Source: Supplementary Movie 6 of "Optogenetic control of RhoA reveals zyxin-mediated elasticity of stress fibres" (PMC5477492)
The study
The authors use light to recruit a RhoA-specific activator (the DH domain of the GEF LARG) to the plasma membrane in a chosen region of living fibroblasts, and study how actin, myosin and forces respond.

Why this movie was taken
It is used to examine myosin dynamics and cytoskeletal flow during local RhoA activation. One NIH 3T3 mouse fibroblast expresses the optogenetic probe and mApple-MLC (myosin light chain, marking myosin, including along stress fibres). Left: mApple-MLC fluorescence, in grey. Right: the flow map computed from those images; arrows give local direction and magnitude of myosin flow (no speed scale is visible). White boxes mark local activation with 405 nm light; the matching figure describes two separate activation periods. Confocal imaging, 20 s per frame, 228 frames; the printed clock (h:min:s) runs from 00:00:00 to 01:15:40. Scale bar 10 µm.

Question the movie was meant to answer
Does myosin intensity or flow change when RhoA is activated locally and when activation stops, and how does any flow relate to the stress fibres?

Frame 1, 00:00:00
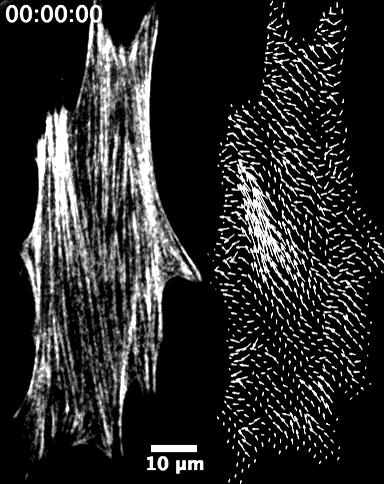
This fibroblast is already under tension along its long axis, before any activation box appears. Its stress fibres are bundles of actin and non-muscle myosin II, normally anchored to the substrate through focal adhesions. RhoA-GTP sustains them in two ways: ROCK promotes light-chain phosphorylation, so myosin assembles and pulls, and formins such as mDia drive actin polymerization. The experiment will recruit the LARG DH domain to one patch of membrane, asking whether local RhoA activity adds myosin there and whether the resulting force imbalance drags fibre material along.

mApple-MLC reports where myosin sits, not how active it is. Here it decorates near-parallel fibres in a beaded pattern, as expected for myosin clusters spaced along actin. It is richest in the bundle ending at the cell's shoulder and along the opposite edge. The concave edges drawn between pointed, presumably adherent corners fit a contractile cortex held at discrete sites.

The baseline is not still. Myosin in and just below the shoulder bundle flows roughly along the fibres toward the shoulder, while flow elsewhere is weaker. This could be spontaneous contraction imbalance or a fibre slipping or yielding; one map cannot separate these. Any light-driven flow must therefore be judged against this pre-existing movement.

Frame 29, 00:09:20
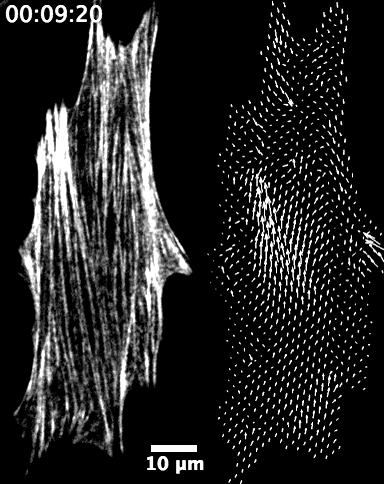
The fibroblast is still in its unstimulated state, with no activation box yet, and its baseline flow proves to be sustained rather than a momentary twitch. Myosin keeps streaming along the shoulder bundle toward the shoulder for the whole nine minutes, but the fast zone thins late on while flow in the neighbouring central fibres becomes more coherent and runs parallel to them. Probably the fibres are mechanically coupled, through crosslinks and shared cortex, so an imbalance in one bundle drags its neighbours. Myosin intensity in the bundle shows no clear matching change.

The side spike retracts by roughly 2 µm, and strong inward flow appears there at the end, consistent with tension overcoming a weakening or sliding adhesion. Adhesions are unlabelled, so this is inference.

The widespread diagonal flow in the first map vanished by the next maps, so it was probably drift or noise; only the shoulder stream is dependable baseline.

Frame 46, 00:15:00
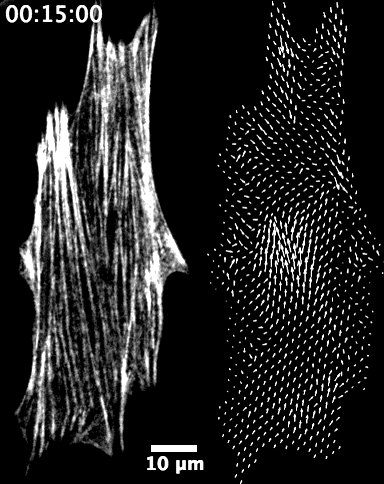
Still without light, the fibroblast's myosin flow reorganises into two opposing streams that run roughly along the stress fibres and converge in the upper-middle of the cell. The fast stream no longer reaches up the shoulder bundle: its leading end retreats gradually toward mid-cell, while myosin in the upper arm and along the adjoining flank moves inward, away from the tips. In other adherent cells, such centripetal flow arises as actin is added to fibres at adhesions and myosin pulls it inward, and that probably contributes here. mApple-MLC shows no clear build-up where the streams meet, so turnover may balance delivery, or the flow may be too slow to concentrate it visibly.

Strong inward flow at the side spike fades by about 13 min, with less than 1 µm of further retraction, suggesting that its anchorage has largely re-stabilised.

I earlier called the shoulder stream the only dependable baseline; the inward flow from the upper arm also persists and must be counted.

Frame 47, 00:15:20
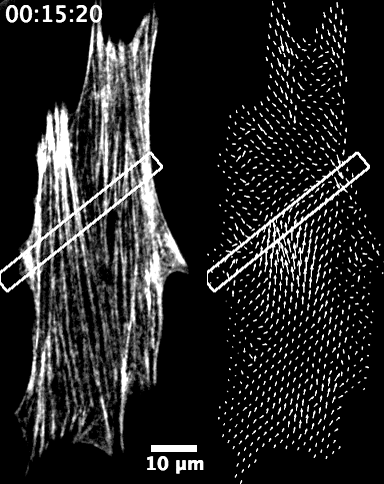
The fibroblast enters its first local activation period with no visible mechanical response: myosin intensity inside the box is unchanged, and the flow map is essentially identical to the one 20 s earlier. Light should now be recruiting the LARG DH domain to this strip of membrane, where it loads RhoA with GTP. Recruitment usually takes seconds, but ROCK signalling, myosin assembly and formin-driven actin growth must follow, so a lag is expected. The map may also average over several frames, which could hide an immediate change.

The strip crosses the whole cell obliquely, cutting through the shoulder bundle, the central fibres and the opposite flank, so extra pulling there would load many fibres partway along their length.

It also lies where the two opposing streams already meet. Convergence alone will therefore not prove a RhoA effect; faster inflow, wider recruitment of fibres or added myosin in the strip would be stronger evidence, especially if it reverses when the light stops.

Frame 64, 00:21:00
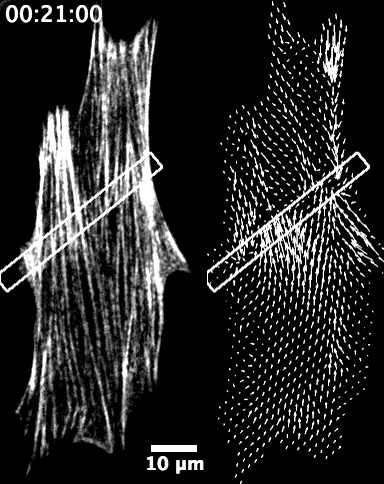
The fibroblast now responds to the light: its stress fibres are being drawn lengthwise into the activated strip from both sides, and myosin is accumulating there. The inflow builds over minutes, first along the flank bundle within about two to three minutes, then in the shoulder bundle and between strip and side spike by 19 to 21 min. The shoulder bundle is the most telling, because its myosin, which earlier streamed toward the shoulder, now moves back toward the strip. This recruitment goes beyond the baseline convergence, though reversal remains to be tested.

RhoA-ROCK signalling probably raises myosin pulling in the strip, and the fibres carry that force well beyond it. Inside the strip mApple-MLC begins to climb within one to two minutes of the light and is already roughly half again brighter on the shoulder and central fibres, with a smaller gain on the flank bundle. The rise is as early as the flow, so local RhoA-driven assembly probably contributes as well as delivery by moving fibres.

One upper-arm tip retracts by roughly 2–3 µm amid strong inward flow, suggesting a slipping adhesion. The side spike barely moves, so its fibres probably slide or lengthen from a held end.

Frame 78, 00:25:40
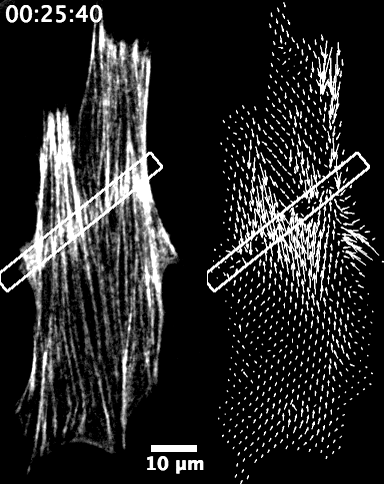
The fibroblast's response is still growing about ten minutes into activation. Fast inflow now spans the shoulder bundle and central fibres on both sides of the strip, and on the far side reaches roughly 10 µm out. Movement is slowest inside the strip, as expected where opposing pulls meet. The shoulder bundle's ends stay in place while its myosin near the strip speeds inward, so the stretch between must lengthen or gain new material, perhaps through strain or actin addition.

mApple-MLC has roughly doubled where shoulder and central fibres cross the strip, while the fibres far beyond it have dimmed slightly. Delivery by flow and local RhoA-ROCK-driven assembly, perhaps drawing on myosin from elsewhere in the cell, could both contribute.

Weaker anchors give way. The upper-arm tip retracts about 6 µm, fastest after 23 min, leaving a ragged row of fibre ends, and the side spike shortens by 2–3 µm, so its end is no longer held as I suggested. Both probably reflect adhesions slipping under load, though the arm's earlier inward flow means light may not be the sole cause.

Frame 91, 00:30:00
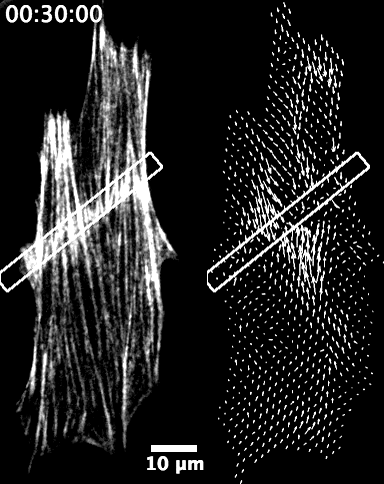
The fibroblast's response begins to ease in parts of the cell while the light stays on: myosin still flows along the fibres into the strip from both sides, but from a narrower set of fibres. The periphery quiets first. Inflow at the side spike and along the upper-arm flank fades markedly by about 29 min, and both tips retract by about 1 µm or less, so their anchors have probably caught again. Far-side central fibres slow from about 0.3 to 0.2 µm per minute only in the last two minutes, whereas fibres on the shoulder side still move at roughly 0.2 µm per minute, so the drop there in the smoothed flow map is probably overstated.

Easing under continued activation suggests that the extra pull is approaching a balance with resistance from stretched fibres and their adhesions. Fading RhoA activity, through negative feedback or loss of recruited probe, could look similar; a drop in flow does not by itself mean a drop in tension. In epithelial cells, traction raised by a light-recruited RhoA activator holds for at least 40 min (PMC5309899).

mApple-MLC is still rising, to about twice its starting level on the shoulder fibres and nearly three times on the central ones within the strip. Myosin is therefore still gaining as part of the inflow eases, arguing against a simple loss of the response.

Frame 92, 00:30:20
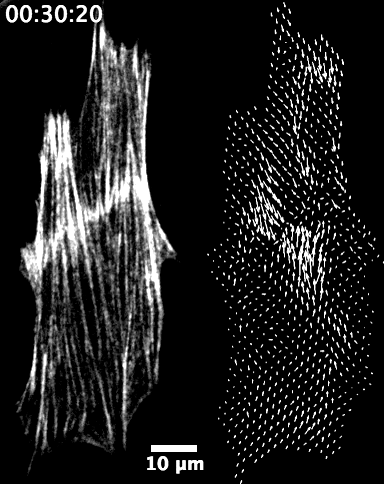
Local activation ends here after about 15 minutes, but the fibroblast has not yet relaxed: myosin still converges along the shoulder and central fibres onto the zone that was lit, in nearly the same pattern as 20 s earlier. That persistence is expected. The LARG DH domain must leave the membrane, which in another cell of this study takes about a minute; RhoA must hydrolyse its GTP, and phosphatase must remove phosphate from myosin light chain before pulling falls. The map may also average across the switch.

With the outline gone, mApple-MLC shows a strong oblique band following the former strip across most of the cell. The shoulder fibres carry about twice their pre-light signal there and the central fibres nearly three times. The flank bundle is bright too, but its signal is close to the display limit, so its true gain is hidden. The band cannot have formed in these 20 s; it built up throughout activation and is probably the product of delivery by flow plus local RhoA-ROCK-driven assembly.

The reversal test now begins: if RhoA sustained this state, both inflow and band should decline.

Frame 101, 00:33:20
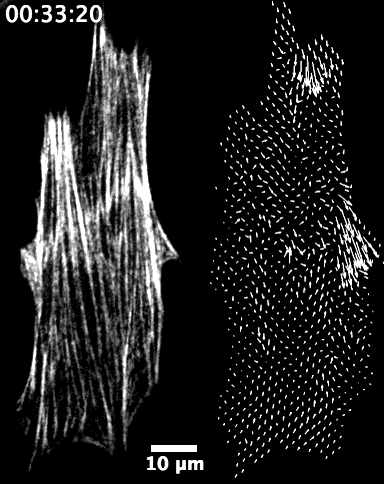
The fibroblast passes the first half of the reversal test: without light, its extra contractility decays within about three minutes. Convergence in the shoulder and central fibres weakens by 31:20 and is almost gone by 32:40, while the oblique mApple-MLC band dims more gradually and still keeps well over half of its gain at 33:20. Sustaining both therefore needed continued RhoA activation; the decay probably combines GTP hydrolysis on RhoA, light-chain dephosphorylation and myosin disassembly.

The system does more than stop. From about 31:20, flank myosin flows away from the former strip toward the spike, accelerating through 33:20, and the spike tip moves outward by roughly 1 µm. Far-side fibres near the shoulder-side edge also begin to creep outward from about 32:20, and the shoulder bundle turns weakly back toward the shoulder. Movement away on both sides suggests elastic recoil: fibre segments stretched during activation shorten again once the opposing pull falls. Purely viscous fibres would halt without returning, though the shoulder bundle had streamed this way before any light, and renewed local contraction or protrusion at the spike could contribute. The central fibres mostly just slow.

Inward flow at the upper-arm tip persists and strengthens, so it does not depend on ongoing illumination.

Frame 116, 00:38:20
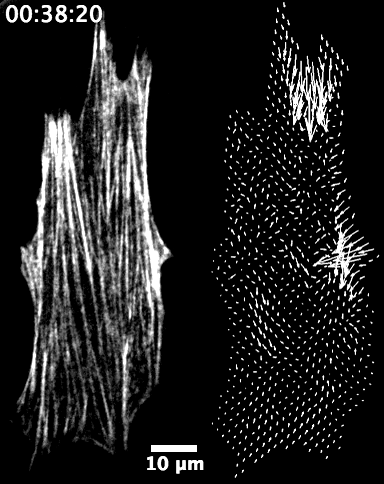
The fibroblast's response to the first activation is now nearly gone, and some of its fibres have partly sprung back. The former strip has lost most of its oblique myosin band, and the bright patch on the flank bundle has shrunk. Far-side fibres near the shoulder-side edge move away from the strip at about 0.2 µm per minute throughout, while shoulder fibres return more slowly toward the shoulder and the far-side central fibres mostly halt. The outward motion is slower than the earlier inflow, which suggests that part of the displacement was elastic and the rest viscous or fixed by turnover. The shoulder's return resembles its old baseline stream, so the far-side reversal is the stronger evidence.

The upper arm now yields without light. From about 34 to 35 min, the ragged middle of its edge pulls back roughly 5–6 µm into a concave arc, while the corners on either side largely hold. Myosin below streams inward along the fibres, faster and over a wider area. Probably the middle adhesions let go and the freed fibres shortened under existing tension.

At the side spike, flow along the flank gives way to inward flow from the tip, which retracts 1–2 µm as mApple-MLC brightens at the base. Recoil therefore cannot be the whole explanation at the flank: local contraction probably contributes, perhaps fed by myosin carried along it.

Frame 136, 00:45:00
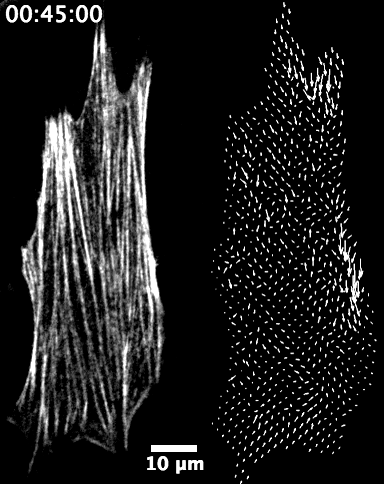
The fibroblast settles into a new, quieter unstimulated state, with flow increasingly confined to the two edges that have been losing their anchors. The shoulder and central fibres stay nearly still, and the outward creep of the far-side fibres near the shoulder-side edge fades by about 43 min, so recoil from the first activation is spent. No myosin band returns.

The side spike collapses by about 2 µm, mostly before 41 min, and is absorbed into a smooth flank. Its tip adhesion probably failed, letting the flank bundle straighten under tension. Inward flow there then gives way to flow along the flank, away from the former strip, which persists and strengthens through 45:00. Lasting this long after the light, it is hard to call elastic recoil; ongoing contraction or fibre sliding is more likely.

In the upper arm, the concave edge deepens by another 3 µm and one corner retracts by 2–3 µm, while the long tip holds. Inflow fades gradually, as expected if the freed fibres are approaching a new force balance.

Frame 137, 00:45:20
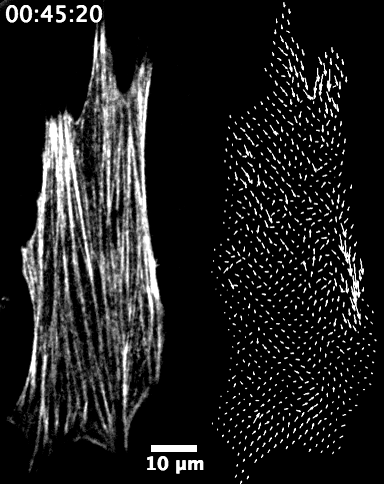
The fibroblast remains in its quiet unstimulated state: its outline, stress fibres and mApple-MLC distribution are essentially unchanged over these 20 s, and no activation box is shown. Myosin still flows inward at the upper arm's concave edge and along the flank away from the former strip, so these movements outlast the first response by about 15 minutes. Probably they reflect the cell's own contraction working on fibres whose anchors have slipped or failed.

The one difference is slightly longer, more aligned arrows over the shoulder and upper central fibres, directed inward from the shoulder. The markings on those fibres have moved by less than about 0.05 µm per minute over the past few minutes, and the arrows run oblique to the fibres, so small drift, noise or averaging across neighbouring frames explains them better than renewed contraction.

For any second activation, the baseline is therefore mostly quiet in the cell's middle but active along the flank and upper arm, where inward movement alone would be weak evidence for RhoA.

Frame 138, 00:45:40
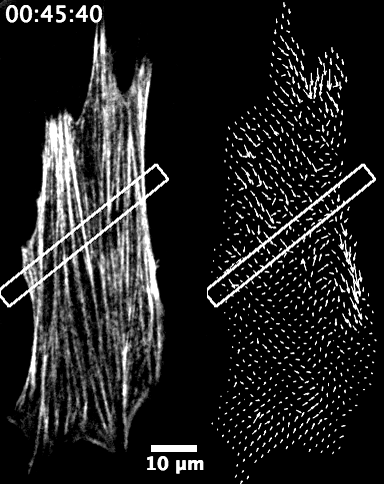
The fibroblast's second local activation begins here, and as at the first onset it shows no mechanical response yet: mApple-MLC is unchanged inside the strip, the stress fibres hold their positions, and flow is nearly the same as 20 s before. The LARG DH domain may already be reaching the membrane, but RhoA loading, ROCK signalling and myosin assembly probably need longer to alter fibre movement.

The strip again cuts obliquely across the shoulder bundle, central fibres and flank bundle, displaced by about 3 µm away from the upper arm, so this tests whether a cell that has lost some anchors can respond again. The weak inward arrows below the shoulder already point toward the strip, but the fibres beneath them have not been seen to drift, so they are no secure sign of either a baseline or a response.

I earlier called flank movement weak evidence, but myosin there flows away from the strip, so slowing or reversal would be telling, as would inflow from the quiet fibres on the strip's far side.

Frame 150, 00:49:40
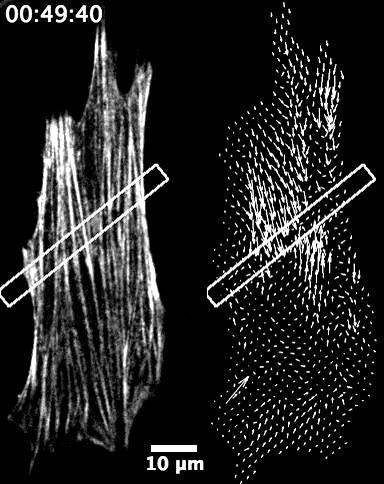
The fibroblast contracts toward the lit strip a second time, so losing anchors has not abolished its response. From about 46:20 to 47:00, the previously quiet central fibres on the far side begin flowing into the strip, reaching about 0.3 µm per minute, while flow in the shoulder fibres speeds up and turns from oblique to nearly parallel with them. Both streams strengthen through 49:40, mostly within about 10 µm of the strip, and meet slow movement inside it. Far-side inflow starts from rest, so local RhoA-ROCK pulling on myosin is the likely cause.

The first response appeared earliest in the flank bundle, but here the flank's outward stream only fades, without clear reversal. Opposing pull from the strip could slow it, or the stream may be running down. Upper-arm inflow extends along the fibres below one corner, which retracts by about 1 µm; pre-existing contraction may contribute.

mApple-MLC starts rising inside the strip within a minute or so and is already roughly 30–50% brighter on the shoulder and central fibres, with a similar start in the small protrusion on the shoulder-side edge. Myosin gain and flow therefore begin together, as they did the first time.

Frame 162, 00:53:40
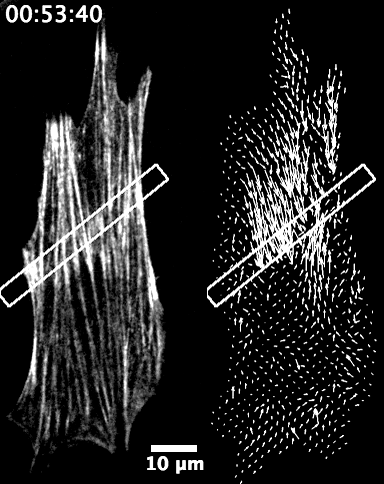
The fibroblast's second response strengthens and spreads about eight minutes into activation, again from both sides. Shoulder fibres carry myosin toward the strip faster and over a broader front, and by 51:40 the central fibres between strip and upper arm have joined them. Far-side central fibres also speed up, to about 0.4–0.6 µm per minute. Some shoulder-side flow now reaches the strip's far edge, so the slow zone I placed inside it has narrowed and the two streams meet closer to that edge. Unequal loading could explain the shift: fibres running toward the weakened upper arm may offer less resistance than those still anchored at the far end.

The upper arm fits that view. Its inward stream lengthens along the fibres almost to the strip, while the concave edge deepens by 1–2 µm and the corner thins to a spike. Pre-existing contraction and light-driven pull may now add together there. The flank still shows no clear inflow.

mApple-MLC has risen by roughly 75–100% where shoulder and central fibres cross the strip, and a bright patch is growing in the shoulder-side edge. That edge has little inflow, which favours local assembly there; on the moving fibres delivery and assembly cannot be separated.

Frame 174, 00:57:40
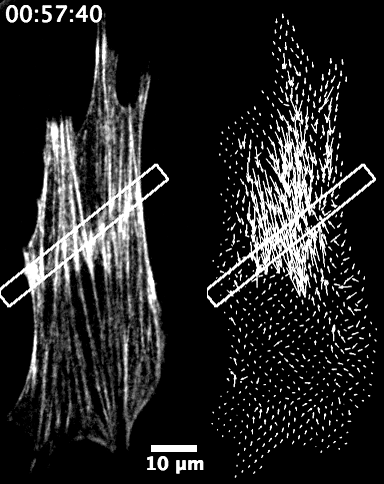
The fibroblast's second contraction now carries fibre material through the lit strip rather than simply gathering it inside. Shoulder and central fibres move faster, at up to roughly 0.5 µm per minute, and myosin-rich segments of the central fibres reach the strip's far edge and pass it by 1–2 µm. There they meet far-side fibres, which still move toward the strip at about 0.3–0.5 µm per minute even though the crowded flow map makes them look like a narrow remnant. The contraction is therefore still two-sided, but its meeting point has moved from within the strip to just beyond it. Faster supply from the weakened upper arm against better-anchored far-end fibres could cause this; spread of active RhoA or already activated myosin past the strip could too.

The upper arm feeds the central stream, while flow along its corner spike fades and the spike's tip retracts by 1–2 µm.

mApple-MLC brightens further where central fibres meet the strip's far edge, in the flank bundle beside that edge and, most strongly, in the patch at the shoulder-side edge. The central gain fits myosin being carried through the strip, although local assembly remains possible; the shoulder-side patch and the flank gain myosin without clear inflow, which favours assembly there.

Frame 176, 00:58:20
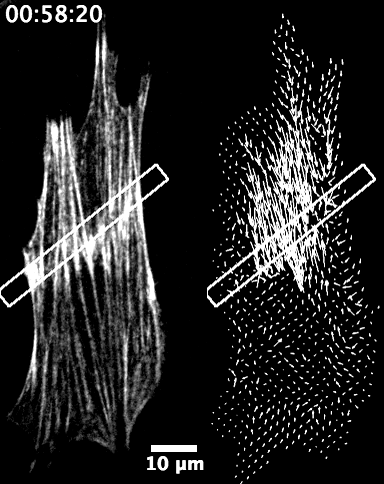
The fibroblast sustains its contraction over these 40 s. Shoulder and central fibres still carry myosin through the lit strip, far-side fibres nearer the flank still approach it, and the outline holds. Flow in the upper arm is at most slightly weaker. One such small change does not show that the response has peaked.

mApple-MLC dims and blurs briefly at 58:00, but this is a focus shift across the cell, not myosin leaving the fibres.

Just beyond the strip, central fibres carry bright, tapering myosin-rich segments that give way to thinner, dimmer stretches, close to where the two streams meet. Material arriving from both sides is probably compacting there. Local assembly, or stretching and thinning of the fibres beyond, could produce the same contrast. The patch at the shoulder-side edge stays the brightest part of the strip without coherent inflow, still favouring assembly there.

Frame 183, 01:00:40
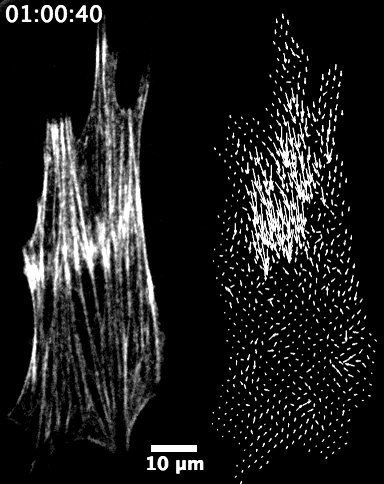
The fibroblast keeps contracting until the light goes off, with at most partial easing. Shoulder fibres still move at about 0.3–0.4 µm per minute and far-side fibres near the flank at about 0.2–0.3. Central fibres between strip and arm ease only slightly, from roughly 0.45 to 0.35. The stronger thinning and drawing back of the central stream in the flow map from about 58 min therefore marks less forward movement past the strip, as opposing streams compact against each other, more than a general loss of pulling. Approach to mechanical balance or feedback on RhoA could explain the easing.

Activation ends at 01:00:40 after about 15 minutes, too recently to show relaxation. The exposed mApple-MLC band is again oblique and strong: about twice the pre-light level on shoulder and central fibres inside the strip. On the central fibres its brightest segments, nearly three times their earlier level, lie a few micrometres beyond it, where the streams meet. This supports myosin being carried through it. The bright patch at the shoulder-side edge, where flow is weak, stays within the strip, as local assembly would predict. The second reversal test begins: band and flow should both decay.

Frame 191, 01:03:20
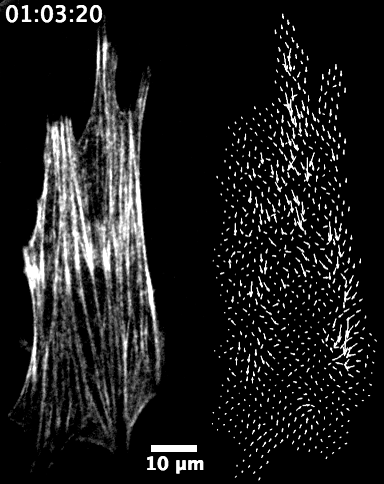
The fibroblast again loses its extra contractility within about three minutes of light-off, so the second reversal repeats the first. Flow in the shoulder and central fibres hardly changes for the first 20 s, weakens clearly by 01:01:40, and is reduced to scattered remnants by 01:03:00. The oblique mApple-MLC band dims more slowly, leaving patches on the central fibres and at the shoulder-side edge. Pulling probably fades as RhoA and light chain are inactivated, while assembled myosin takes longer to disperse.

Along the flank, myosin begins flowing away from the former strip by about 01:02:00 and speeds up through 01:03:20. This outward stream had faded during activation and also appeared soon after the first light-off, so release from the strip's opposing pull is now a stronger explanation than chance. By about 01:03:00 other far-side fibres also turn outward, at roughly 0.1–0.25 µm per minute near the former strip, after moving inward throughout the activation. Elastic recoil fits this reversal, though contraction farther along the fibres could add to it. The fibres on the shoulder side show no recoil yet.

Weak inward flow persists in the upper arm without further retraction.

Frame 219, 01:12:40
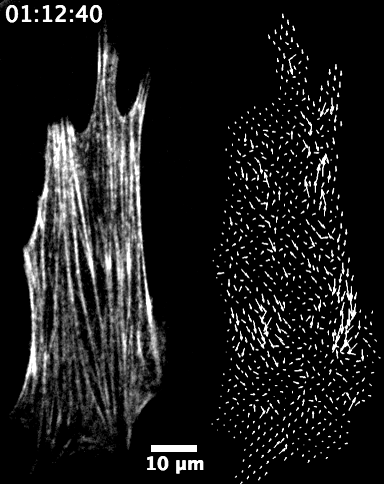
The fibroblast completes its second reversal about 12 minutes after light-off. The oblique mApple-MLC band has largely dispersed, with the shoulder-side patch faded and only faint bright segments left on the central fibres. The stream along the shoulder and central fibres is lost by about 01:06:20 and does not return.

Myosin along the flank keeps moving away from the former strip. This stream strengthens and lengthens until about 01:06:20, then shortens but persists. Far-side fibres near the shoulder-side edge also flow outward, fastest at about 0.2–0.3 µm per minute around 01:05:00 and more slowly afterwards, while the outward movement of the far-side central fibres is weaker and stops by about 01:07:00. From about 01:08:00 weak flow in the upper flank appears to run toward the upper arm. Early outward motion that then slows fits viscoelastic recoil, but the persistent edge streams suggest that ongoing contraction elsewhere helps sustain them.

In the upper arm, inflow from the long tip fades by about 01:08:00. The concave edge deepens by no more than about 1 µm and becomes a smooth, fibre-rimmed arc, suggesting that tension remains between anchored corners.

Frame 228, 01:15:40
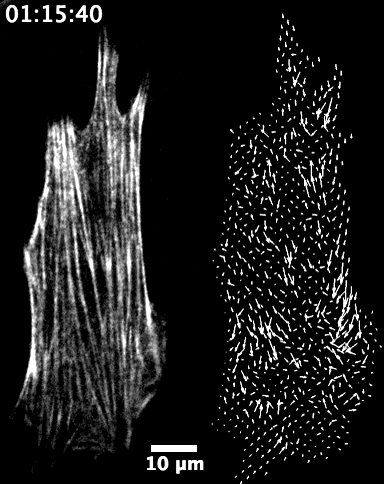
The fibroblast ends in a moving steady state, about 15 minutes after the second light-off, rather than coming to rest. Its outline and mApple-MLC pattern barely change, with only faint bright segments left on the central fibres, yet myosin on the far-side fibres and flank still flows away from the former strip. The far-side stream holds at about 0.1 µm per minute, while the flank stream is faster. Passive recoil should be fading by now, so the cell's own contraction probably drives much of this flow. Weak inward flow along the corner spike and from the far end fits that reading.

Across both cycles, local RhoA activation drew fibre material from both sides toward, and later through, the lit strip within minutes. A strong myosin band, at least twice the starting signal on many fibres, grew alongside. The fast inflow and the band were lost without light, and some fibres partly sprang back, although lost anchors were not restored. Repetition supports a light-driven effect, but this is one cell, with no probe-free control in the movie.

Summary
This fibroblast carries tension in actin-myosin stress fibres anchored to the substrate, and RhoA, acting through ROCK and formins, normally sustains that pull. Before light, myosin already streamed along the fibres. During the first activation (15:20 to about 30:20), fibres were drawn lengthwise into the lit strip from both sides within minutes, at roughly 0.2–0.5 µm per minute. By 30:00 the flank had quieted and far-side fibres had slowed, with the light still on. An oblique mApple-MLC band grew from the first minutes to two to three times the starting signal on the shoulder and central fibres, then faded over about ten minutes after light-off, while the fast inflow decayed within about three. Far-side and flank fibres then moved slowly back outward. Meanwhile the upper arm and side spike retracted, probably because adhesions slipped, and the arm kept yielding in the dark.

The second activation (45:40 to about 01:00:40) again drew fibres in from both sides, but by 57:40 shoulder-side material was passing through the strip and meeting the far-side fibres just beyond it. Inflow again decayed within about three minutes of light-off, followed by outward movement on the far side and flank. Slower streams away from the former strip persisted to 01:15:40. Most fibres survived both cycles, but the lost anchorage was not restored.

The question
The movie answers this clearly for flow and intensity, less so for mechanism. Local activation drives myosin flow along the stress fibres toward the strip (21:00, 25:40; 49:40 to 57:40), and flow subsides after release (31:20 to 33:20; 01:01:40 to 01:03:20). Myosin intensity in or beside the strip starts to rise within a minute or two, together with the flow, and reaches at least twice its starting level on many fibres by light-off (30:20, 01:00:40); display saturation hides part of the gain. It then falls more slowly than flow. Flow reverses on part of the far side and along the flank after both releases, as elastic recoil would predict, but the return is slower than the inflow, and contraction elsewhere could add to it. Baseline flow, failing anchors, one cell, no probe-free control, no speed scale and a flow map that seems to average neighbouring frames limit the causal and quantitative reading.

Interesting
First, the meeting point of the two streams lay within the strip in the first activation but moved 1–3 µm past its far edge in the second, carrying the brightest central myosin with it. This could mean that anchorage decides where contracted material goes: the arm had weakened by then. I am fairly sure of the shift but unsure of the cause, because the second strip also lay about 3 µm farther from the arm. Image paxillin with traction forces, and cut one anchor by laser before activating an unchanged strip.

Second, easing under sustained light was uneven. In the first activation the flank and far side slowed while shoulder fibres did not; in the second, shoulder fibres kept moving until light-off. Mechanical balance differing between fibres is more likely than a general fall in RhoA activity, but confidence is moderate. Combine a RhoA biosensor, probe imaging and traction microscopy during longer activation.

Third, recoil was partial and differed between fibres: far-side fibres near the shoulder edge and the flank moved back, while most central fibres largely stopped. The edge streams last too long for simple recoil, so elastic return followed by contraction elsewhere is my best guess; confidence is low. Track photobleached marks on fibres, with ROCK inhibited at light-off to test for active pulling.

